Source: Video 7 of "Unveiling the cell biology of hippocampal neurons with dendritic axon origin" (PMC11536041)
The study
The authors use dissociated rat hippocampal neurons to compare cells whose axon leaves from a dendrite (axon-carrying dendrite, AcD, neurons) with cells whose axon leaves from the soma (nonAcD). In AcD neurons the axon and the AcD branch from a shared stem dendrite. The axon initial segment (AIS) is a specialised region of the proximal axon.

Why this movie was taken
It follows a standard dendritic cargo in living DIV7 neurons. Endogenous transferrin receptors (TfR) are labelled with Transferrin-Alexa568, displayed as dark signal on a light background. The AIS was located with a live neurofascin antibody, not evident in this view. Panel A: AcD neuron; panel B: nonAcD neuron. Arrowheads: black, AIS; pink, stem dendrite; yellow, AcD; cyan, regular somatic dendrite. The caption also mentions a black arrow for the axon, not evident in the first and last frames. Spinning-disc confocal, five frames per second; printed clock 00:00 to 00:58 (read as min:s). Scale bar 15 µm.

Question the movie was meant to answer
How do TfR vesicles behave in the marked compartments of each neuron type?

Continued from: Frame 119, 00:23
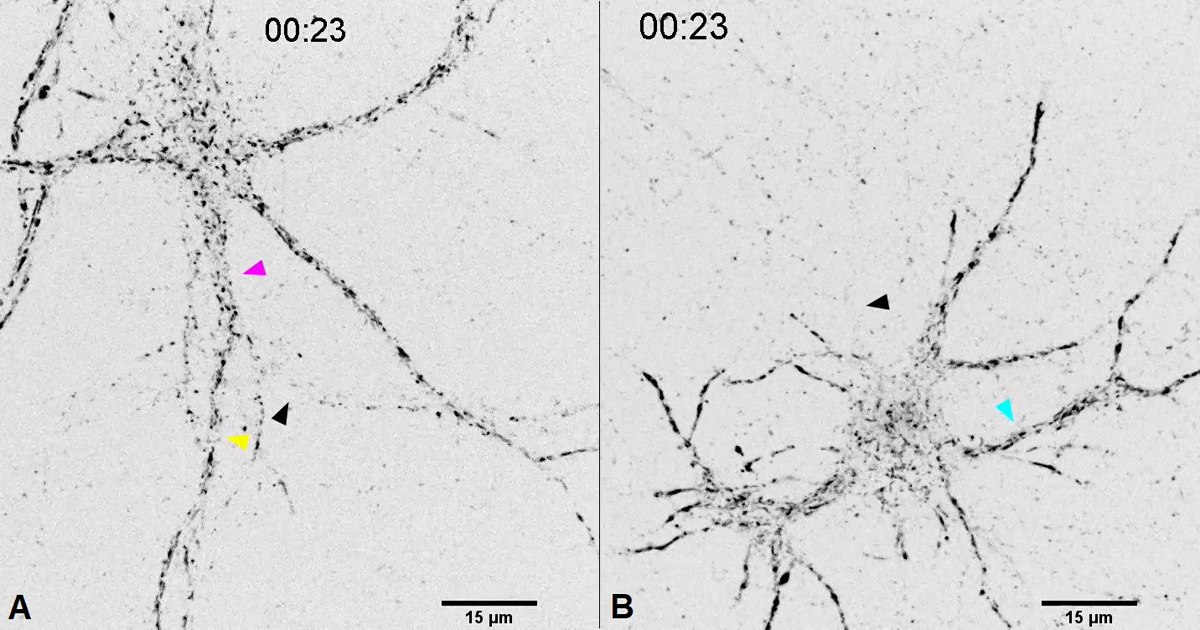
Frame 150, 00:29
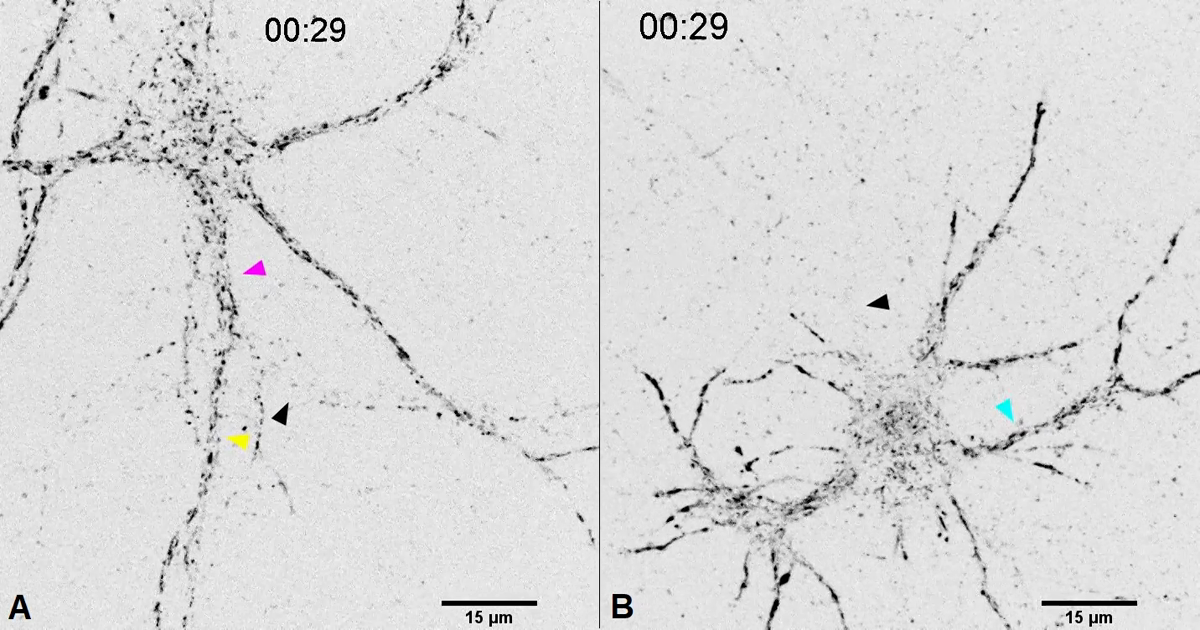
The AcD neuron returns a TfR carrier from the mouth of its side process to the stem. The rod-like carrier, which had waited there since the start, glides back about 4 µm in four seconds and merges with the puncta on the stem's axon-facing edge. The denser strand that then appears along this edge is built largely by its arrival, and the strand soon extends up the stem toward the soma. If the side process is the proximal axon, as its origin and the AIS marker suggest, this is a dendritic cargo that stopped at the axon's entrance and was retrieved. In other work, somatodendritic vesicles that stray toward the axon are turned away before the AIS or brought back from it by dynein or myosin [PMC4814528].

The retrieval is not complete. The fainter element that separated from the rod moves several micrometres outward into the side process and stops there.

Carriers also gather at the base of the upper dendrite on the AIS side, while the oblique dendrite carries outward runs, so stopping and directed transport are not unique to the fork. The nonAcD label keeps fading, and its regular dendrite stays loaded.

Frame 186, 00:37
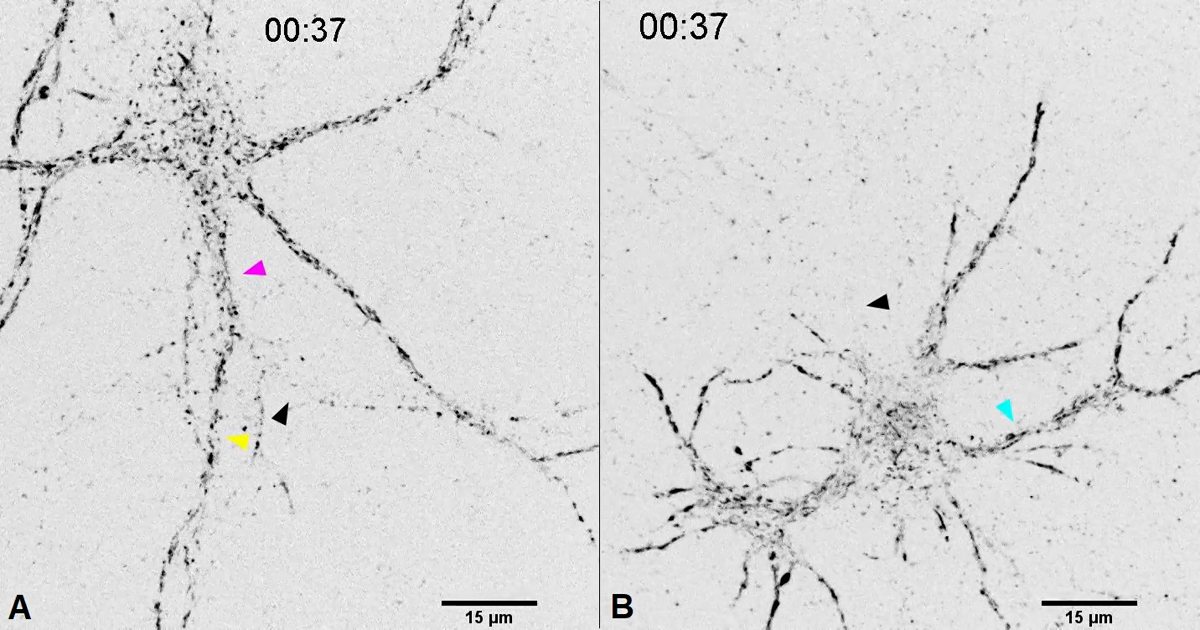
The AcD neuron sends a TfR carrier from its stem into the AcD. A rod in the lower stem passes the fork and continues into the AcD, covering about 10 µm in six seconds; it adds to the compact group just past the fork and does not turn toward the AIS. At the same time, a pair of carriers from far out in the AcD runs toward the soma, so the branch is supplied and drained at once.

The dense strand on the axon-facing edge of the lower stem loosens as label shifts several micrometres up the stem. This is probably the carrier retrieved from the side process continuing toward the soma, though it merged with other puncta and its identity is not certain. The oblique dendrite also passes clustered carriers outward, so stop-and-go transport operates without a fork.

The lone punctum between the AcD and AIS markers has been in place since the start and stays still, so it is not a carrier arriving along the axon.

In the nonAcD axon, one faint punctum stays near the AIS marker for most of the interval, while a few others shift farther out; no train forms.

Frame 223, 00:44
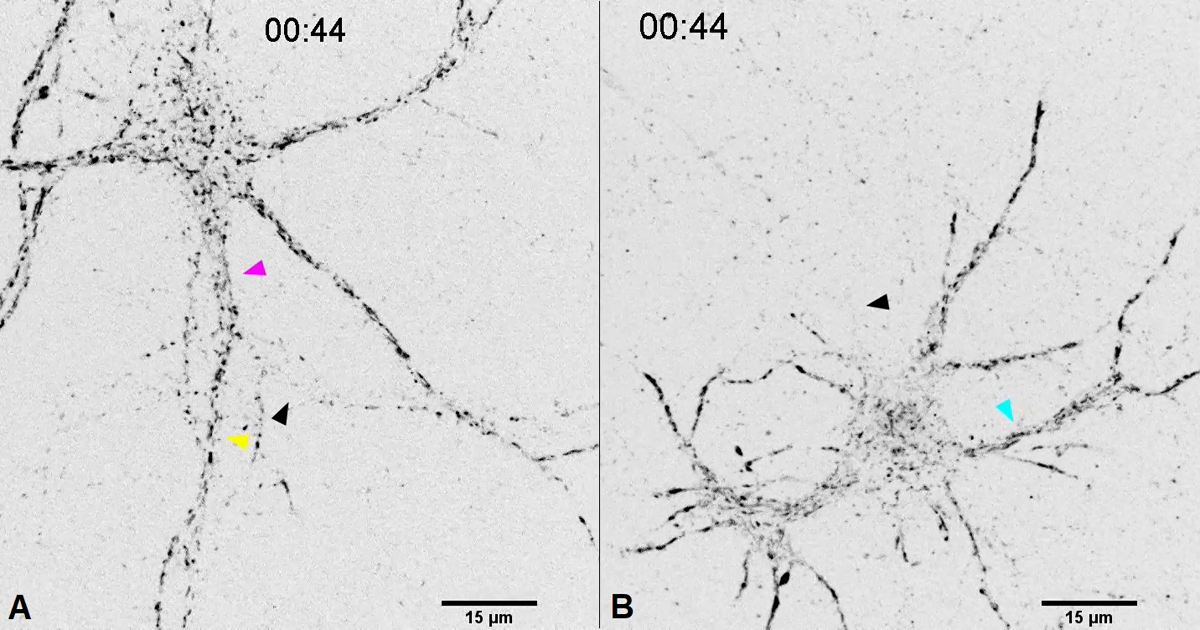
The AcD neuron keeps stem and AcD stocked with TfR by traffic in both directions. The carrier that came through the fork continues several micrometres outward, while the pair coming in from the far AcD passes the AcD marker and runs on toward the fork; they pass each other partway. Departures and arrivals explain why the stretch near the AcD marker becomes more gapped while the group just past the fork tightens and loosens. Beside the stem marker, dots on the axon-facing edge give way to a thin line, perhaps a tubule or small carriers in file on a microtubule.

The lone punctum near the AIS marker is still in place, favouring a stationary endosome or adherent label. At the base of the upper dendrite on the AIS side, carriers gather into a denser streak a short way out, so pausing needs no fork.

In the nonAcD axon, the faint punctum that had rested beside the AIS marker moves about 5 µm toward the soma within some four seconds and fades from view. Return, not entry, is thus the movement seen most clearly here. The regular dendrite stays loaded.

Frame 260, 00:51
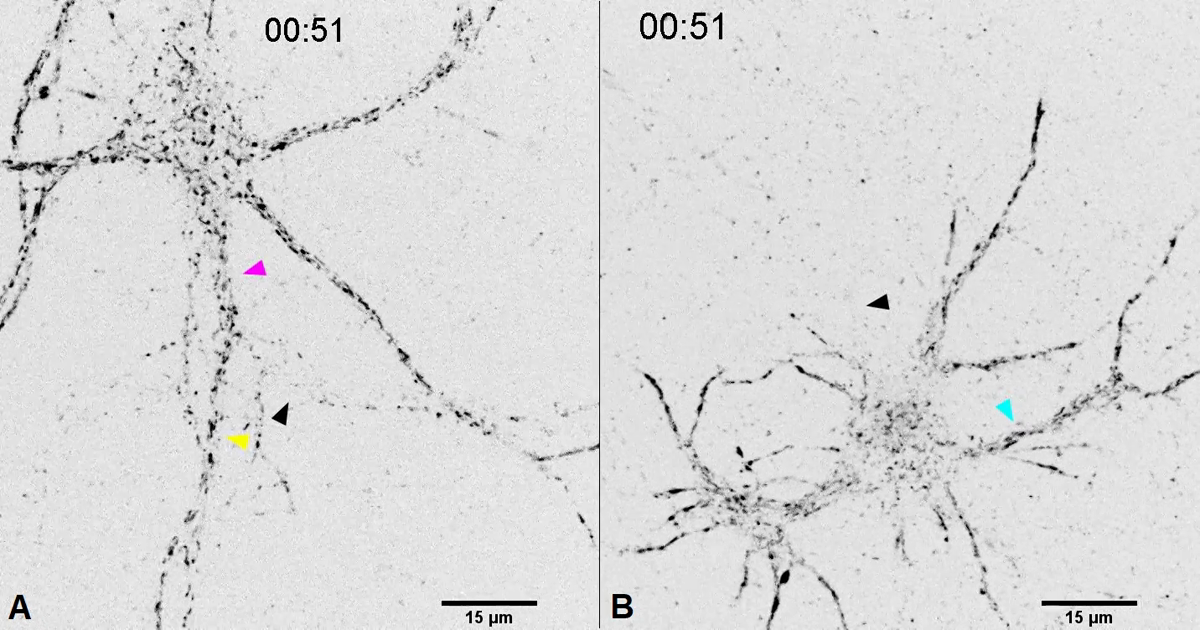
The AcD neuron again passes a TfR carrier from the AcD into the stem. The elongated strand just past the fork lengthens toward the soma, and a carrier from it reaches the fork puncta and then the lower stem within about four seconds, leaving a beaded file behind. The fork therefore carries dendritic cargo both ways, and the group beside it empties partly by return to the stem. Beside the stem marker, the thin line breaks into dots and short rods, which favours small carriers in file over one lasting tubule.

In the beaded side process near the AIS marker, a very faint punctum drifts toward the stem while the brighter puncta stay put. The lone punctum between the markers stays dark but stretches into a short rod, so it is a changing endosome and not inert label.

In the soma above the stem, short elements form a loop-like arrangement that persists for a few seconds, perhaps tubular endosomes or aligned vesicles. At the base of the upper dendrite on the AIS side, carriers concentrate into a compact streak and then spread along the shaft. The nonAcD label has paled further, and its AIS region gains no carrier train.

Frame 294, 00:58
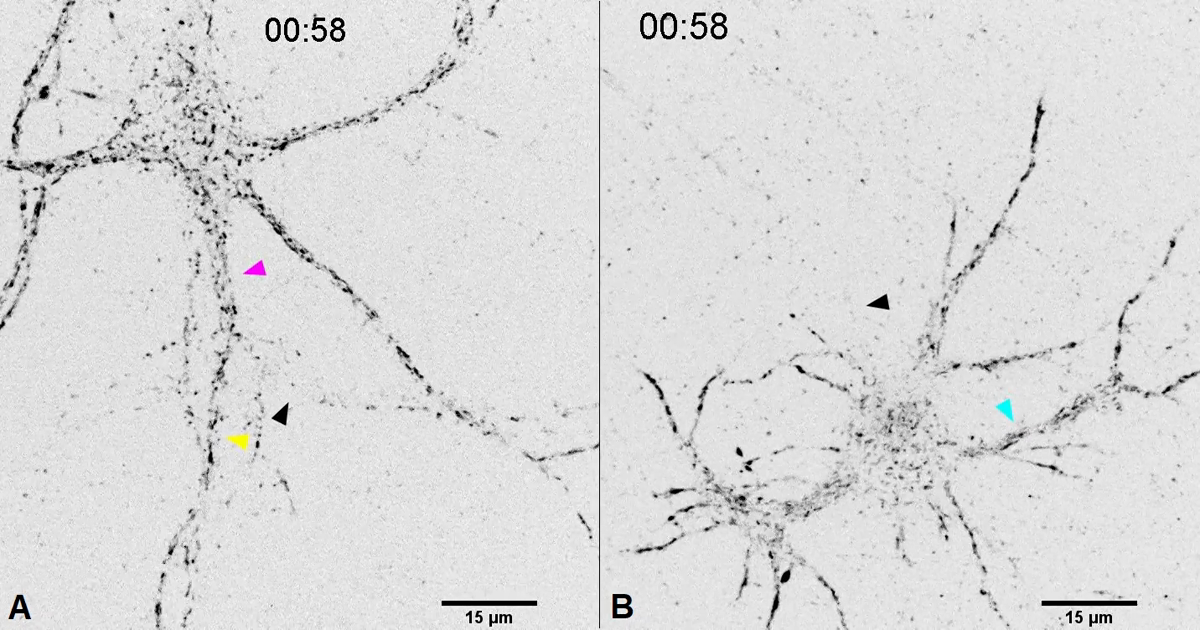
The AcD neuron ends the minute with its stem and AcD still supplied with TfR and the AIS side still sparse, so two-way traffic has not eroded its polarity. In the side process, the very faint punctum completes a run of about 12 µm toward the stem, and a small element at the mouth slides back into the stem. The lone punctum between the markers fades, having shifted only about a micrometre. Just past the fork on the AcD side, a compact group tightens late in the interval and then loosens. Beside the stem marker, carriers thin into smaller, more widely spaced dots. In the soma, the loop-like arrangement remains recognisable.

In the nonAcD neuron, the dense streak beside the regular-dendrite marker spreads into paler strands. Its label has halved since the start, and off-cell specks fade similarly, so bleaching explains much of this. In its axon a faint punctum again moves toward the soma and reaches the AIS marker.

Both neurons thus keep TfR mainly somatodendritic. The carriers seen moving stemward from the AcD neuron's side process, and somaward in the nonAcD axon, support retrieval as part of the reason, but faint outward movements also occur and the motors are not reported.

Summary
Both neurons keep transferrin receptors mainly in their somata and dendrites while carriers run, pause and turn. At 00:00 this polarity already exists: the AcD neuron's stem and AcD are loaded and its AIS side is sparser, while the nonAcD neuron's regular dendrite is loaded and its AIS region nearly empty.

In the AcD neuron, carriers cross the fork both ways at 1-2 µm/s: from AcD to stem at 00:20-00:22 and 00:47-00:52, and from stem to AcD at 00:30-00:37. A rod-like carrier waits at the mouth of the side process, probably the proximal axon, for 23 seconds, then returns to the stem (00:23-00:27) as a fainter element goes outward. In the nonAcD neuron, dendritic carriers gather and disperse, and thin curved elements come and go in the soma. A few faint puncta in its axon move mostly toward the soma. NonAcD label halves over the minute, largely by bleaching, while AcD label falls less.

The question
The movie answers this partly. In the stem, AcD and other dendrites, TfR carriers make runs in both directions, separated by pauses (for example, two pass each other in the AcD at 00:14 and again near 00:41). On the AcD neuron's axon side, one carrier stops at the entrance and returns, and fainter ones move stemward at 00:05-00:07 and 00:47-00:56. Exclusion is not complete, since faint elements also move outward (00:08-00:10, 00:23-00:27). In the nonAcD axon, faint puncta stop beside the AIS marker and then move toward the soma (00:13, 00:18-00:23, 00:36-00:40). Stopping and return thus occur in both cells, consistent with sorting before the AIS and retrieval from it [PMC4814528]. Overlapping neurites leave the side process's identity probable, not certain, and one cell of each type cannot establish a general rule.

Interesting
The carrier that turns back at the side process (00:23-00:27) is clear; that the process is the axon is less sure. Dynein on outward-pointing axonal microtubules would produce this return. Overlaying neurofascin and a single-cell fill, then blocking dynein acutely, would test it.

Carriers repeatedly gather just past the fork on the AcD side (00:18, 00:37 to 00:58), and some leave it for the stem. Changing microtubule polarity or actin patches could make them stop, but dendrites without this fork show similar pauses. Kymographs with microtubule and actin labels in many cells would show whether the fork is special.

The nonAcD axon carries a few faint, mostly soma-directed puncta. They could be receptors retrieved after leaking in, or endosomes formed in the axon. I am fairly sure of the motion, because neighbouring background shows none, but not of the origin. Longer, less bleached recordings with Rab5 and Rab11 markers would separate these.

